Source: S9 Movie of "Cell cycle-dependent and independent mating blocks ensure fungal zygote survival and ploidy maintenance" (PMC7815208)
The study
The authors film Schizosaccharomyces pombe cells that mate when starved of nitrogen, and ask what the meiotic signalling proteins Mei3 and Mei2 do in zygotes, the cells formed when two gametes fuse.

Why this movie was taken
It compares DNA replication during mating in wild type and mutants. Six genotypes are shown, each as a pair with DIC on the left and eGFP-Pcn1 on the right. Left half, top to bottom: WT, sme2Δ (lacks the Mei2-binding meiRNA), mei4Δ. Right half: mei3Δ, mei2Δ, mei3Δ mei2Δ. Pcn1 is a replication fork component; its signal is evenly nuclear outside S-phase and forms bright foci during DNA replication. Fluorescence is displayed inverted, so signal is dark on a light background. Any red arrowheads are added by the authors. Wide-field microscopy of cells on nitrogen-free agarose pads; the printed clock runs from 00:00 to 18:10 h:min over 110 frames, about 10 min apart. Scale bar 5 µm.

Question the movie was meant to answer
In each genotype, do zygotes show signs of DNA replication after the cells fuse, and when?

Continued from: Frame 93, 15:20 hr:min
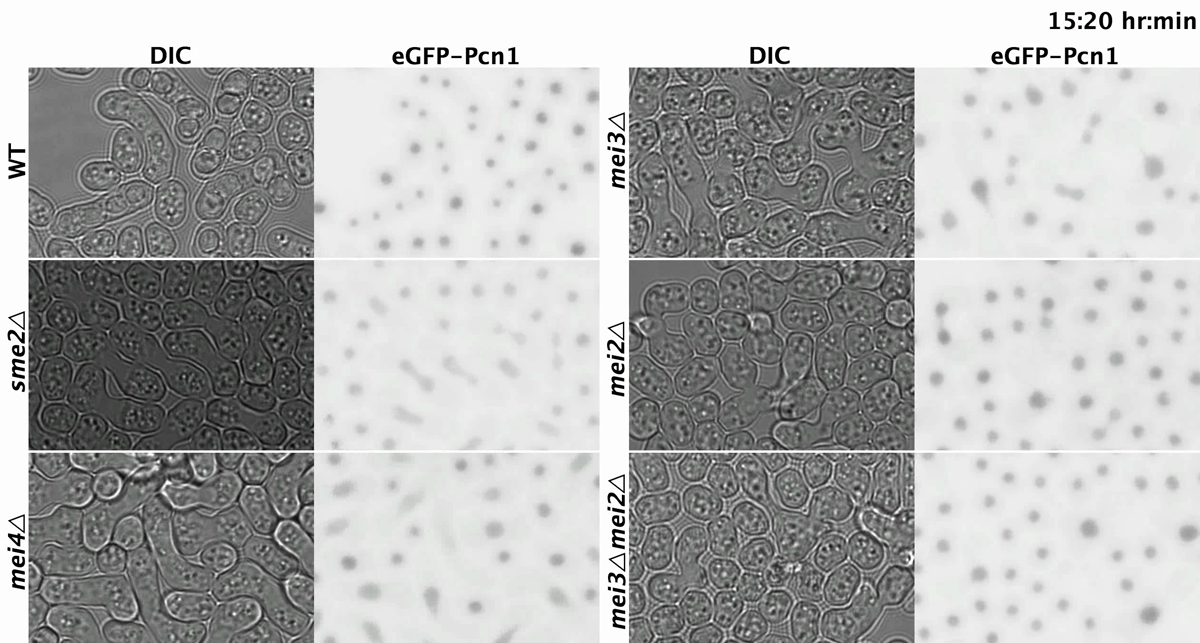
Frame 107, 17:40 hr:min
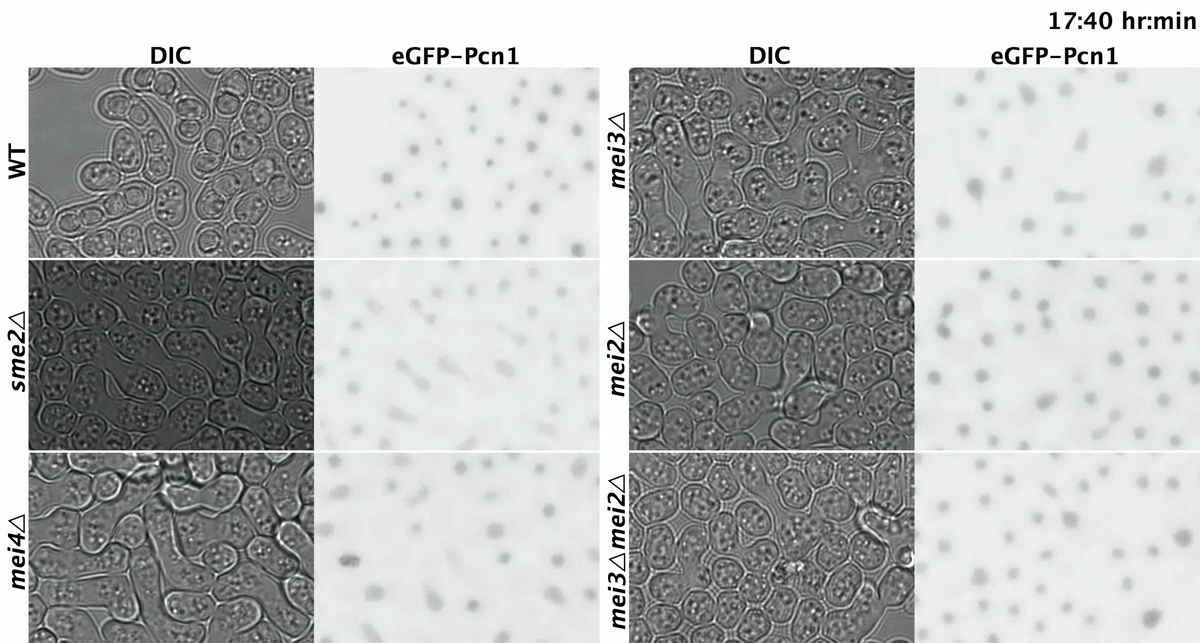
Replication remains available very late, in *mei4Δ* and *sme2Δ*. In *mei4Δ*, two even nuclei linked at 17:00, merged into one still fairly even mass at 17:10, and had intense Pcn1 clumps by 17:20; here nuclear fusion preceded clear foci, so the order is not fixed. In *sme2Δ*, another pair formed foci in both separate nuclei at 16:20, and they are still speckled after 80 minutes, bridged but not merged. The pair at the field's edge joined its nuclei by about 15:40 and kept specks until about 17:20, so it completed a clear S-phase. Older *sme2Δ* nuclei stay nearly motionless. Older *mei4Δ* zygotes keep smooth, shifting streaks without dividing, consistent with arrest after S-phase.

Wild-type zygotes keep their small nuclei, and rounded bodies stand out inside the lower long cell from about 15:40, probably ascospores.

*mei3Δ* zygotes complete karyogamy without replicating. The two latest dumbbells have contracted into a compact mass and a short rod, both even, and the first zygote is now 1020 minutes without foci. Double-mutant nuclei likewise stay even.

In *mei2Δ*, the zygote that never showed foci keeps one large, even nucleus, while the parted nuclei of the first pair stay separate and even, without another S-phase.

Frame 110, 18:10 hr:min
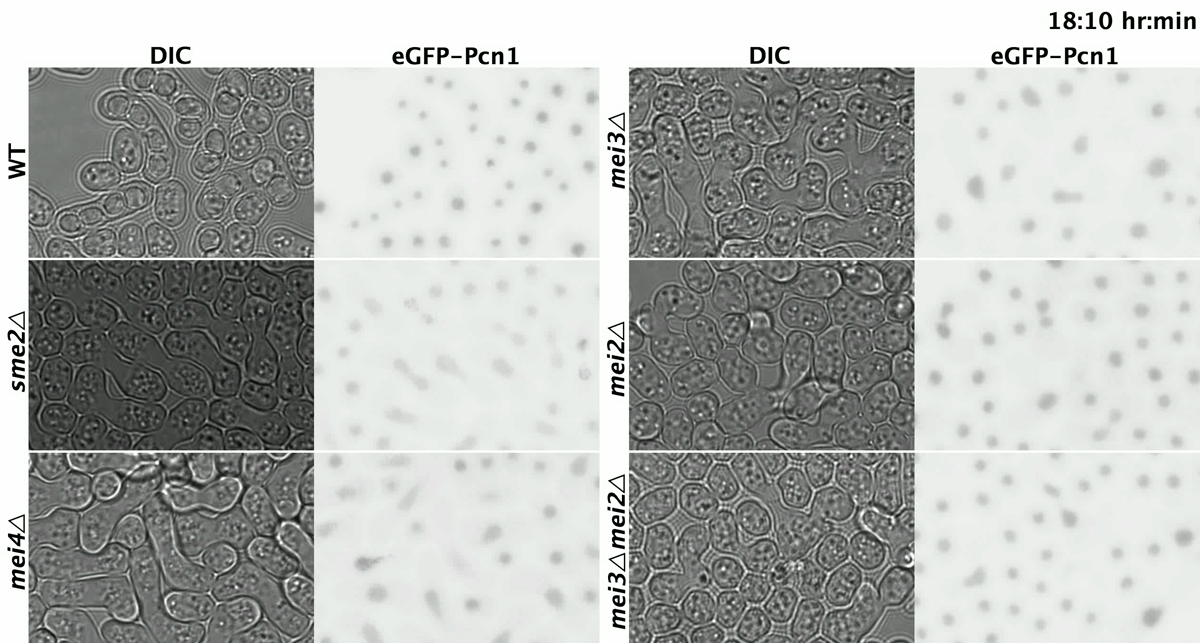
Late *sme2Δ* partners are entering premeiotic S-phase as the movie ends, so meiRNA is still dispensable for starting it. Two nuclei at the right-hand side of the field, even and faint at 17:40, formed Pcn1 foci together by 17:50 and strengthened them while still separate. The pair that began at 16:20 is still faintly speckled at 18:10, nearly two hours on, with its nuclei bridged. Older *sme2Δ* nuclei stay smooth and nearly still.

In *mei4Δ*, the clumped nucleus drew out a tapered tail by 18:10 while still speckled, so horsetail-like pulling again starts during S-phase.

*mei3Δ* zygotes remain even, the first now 1050 minutes without foci, and the double mutant matches. *mei2Δ* shows no new foci, and wild-type post-meiotic nuclei are unchanged. Overall, zygotes replicate within this movie only when Mei3 is present. The two *mei2Δ* zygotes that did so suggest that Mei3 can act partly without Mei2, but at least two other *mei2Δ* zygotes stayed even for 12 hours or more, so Mei2 still makes replication more reliable. Mei3 is needed only in zygotes: unmated cells replicated without it being expected there.

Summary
Starved gametes fuse, pool their cytoplasm and bring their nuclei together. At 00:00 nearly all are separate, with even Pcn1 and no convincing replication. Wild-type, *sme2Δ* and *mei4Δ* zygotes have Pcn1 foci by 02:50. In a wild-type pair, foci formed in separate nuclei at 04:30, the nuclei joined by 04:50, and Pcn1 smoothed by 06:10; S-phase takes about 90–110 minutes. The fused nucleus then stretches in horsetail-like prophase and divides twice: the oldest zygote had four nuclei by 03:20, the marked one two at 10:00 and four by 11:30, with probable spores later.

After replication, *sme2Δ* nuclei stay elongated but almost still, while *mei4Δ* nuclei keep shifting without dividing. Two *mei2Δ* zygotes replicate (from 03:50 and 10:40); the first parts its nuclei around 13:20 and appears to form a wall, while other *mei2Δ* zygotes never show foci. *mei3Δ* zygotes fuse from 00:40, join their nuclei and round up; double-mutant zygotes behave similarly, and one pair probably lyses. Mei3 thus appears to couple fusion to replication, partly without Mei2. A few unmated cells finish a last cycle. No zygote visibly repeated S-phase.

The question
The movie answers this clearly for wild type, *sme2Δ* and *mei4Δ*: zygotes replicate soon after apparent fusion, often before their nuclei join (02:50, 04:30, 06:40). *mei3Δ* zygotes show no foci, the first for 1050 minutes (00:40–18:10), and double-mutant zygotes show none either; a very brief S-phase between frames cannot be excluded. The answer for *mei2Δ* is mixed. Two zygotes formed synchronous foci, 03:50–05:20 and 10:40–13:30; DIC shows an open neck in both, in the second already at 09:50. At least two other *mei2Δ* zygotes stayed even for 12 hours or more. A lone *mei2Δ* nucleus with foci at 02:20–04:20 belonged to an unmated cell that divided at 07:00. Even Pcn1 cannot separate G1 from G2, so the *mei3Δ* arrest needs DNA measurements.

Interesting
1. Partner nuclei usually start S-phase together while still separate, but in one late *mei4Δ* pair they merged first (17:10, foci at 17:20). A diffusible signal in the shared cytoplasm probably triggers both, independently of karyogamy. Test: film Pcn1 with a cytoplasmic fusion marker at one-minute intervals, and ask whether karyogamy-defective (*tht1Δ*) zygotes still replicate synchronously.

2. *mei2Δ* zygotes have two fates: one that replicated later parted its nuclei, while a neighbour that did not simply merged them. Leaving G1 may commit a zygote to a mitosis-like division. This rests on few cells. Test: film Pcn1 with a spindle and a division-ring marker in many *mei2Δ* zygotes.

3. Replication often ends with one intense spot, in wild type (07:00), *sme2Δ* (08:20), *mei4Δ* (13:00) and *mei2Δ* (13:20). Some region, perhaps the rDNA, may finish last. The spot is clear; its identity is a guess. Test: image Pcn1 with a nucleolar marker such as Gar2.

4. Elongated *sme2Δ* nuclei move about 0.1 µm between frames, *mei4Δ* nuclei about 0.6 µm. In earlier work nuclear movements without Mei4 lasted more than 8 h (PMC4359684). Without meiRNA, zygotes may fail to sustain the pulling; the cause is unknown, and ten-minute sampling could hide small oscillations. Test: film spindle pole bodies, microtubules and dynein at short intervals in both mutants.

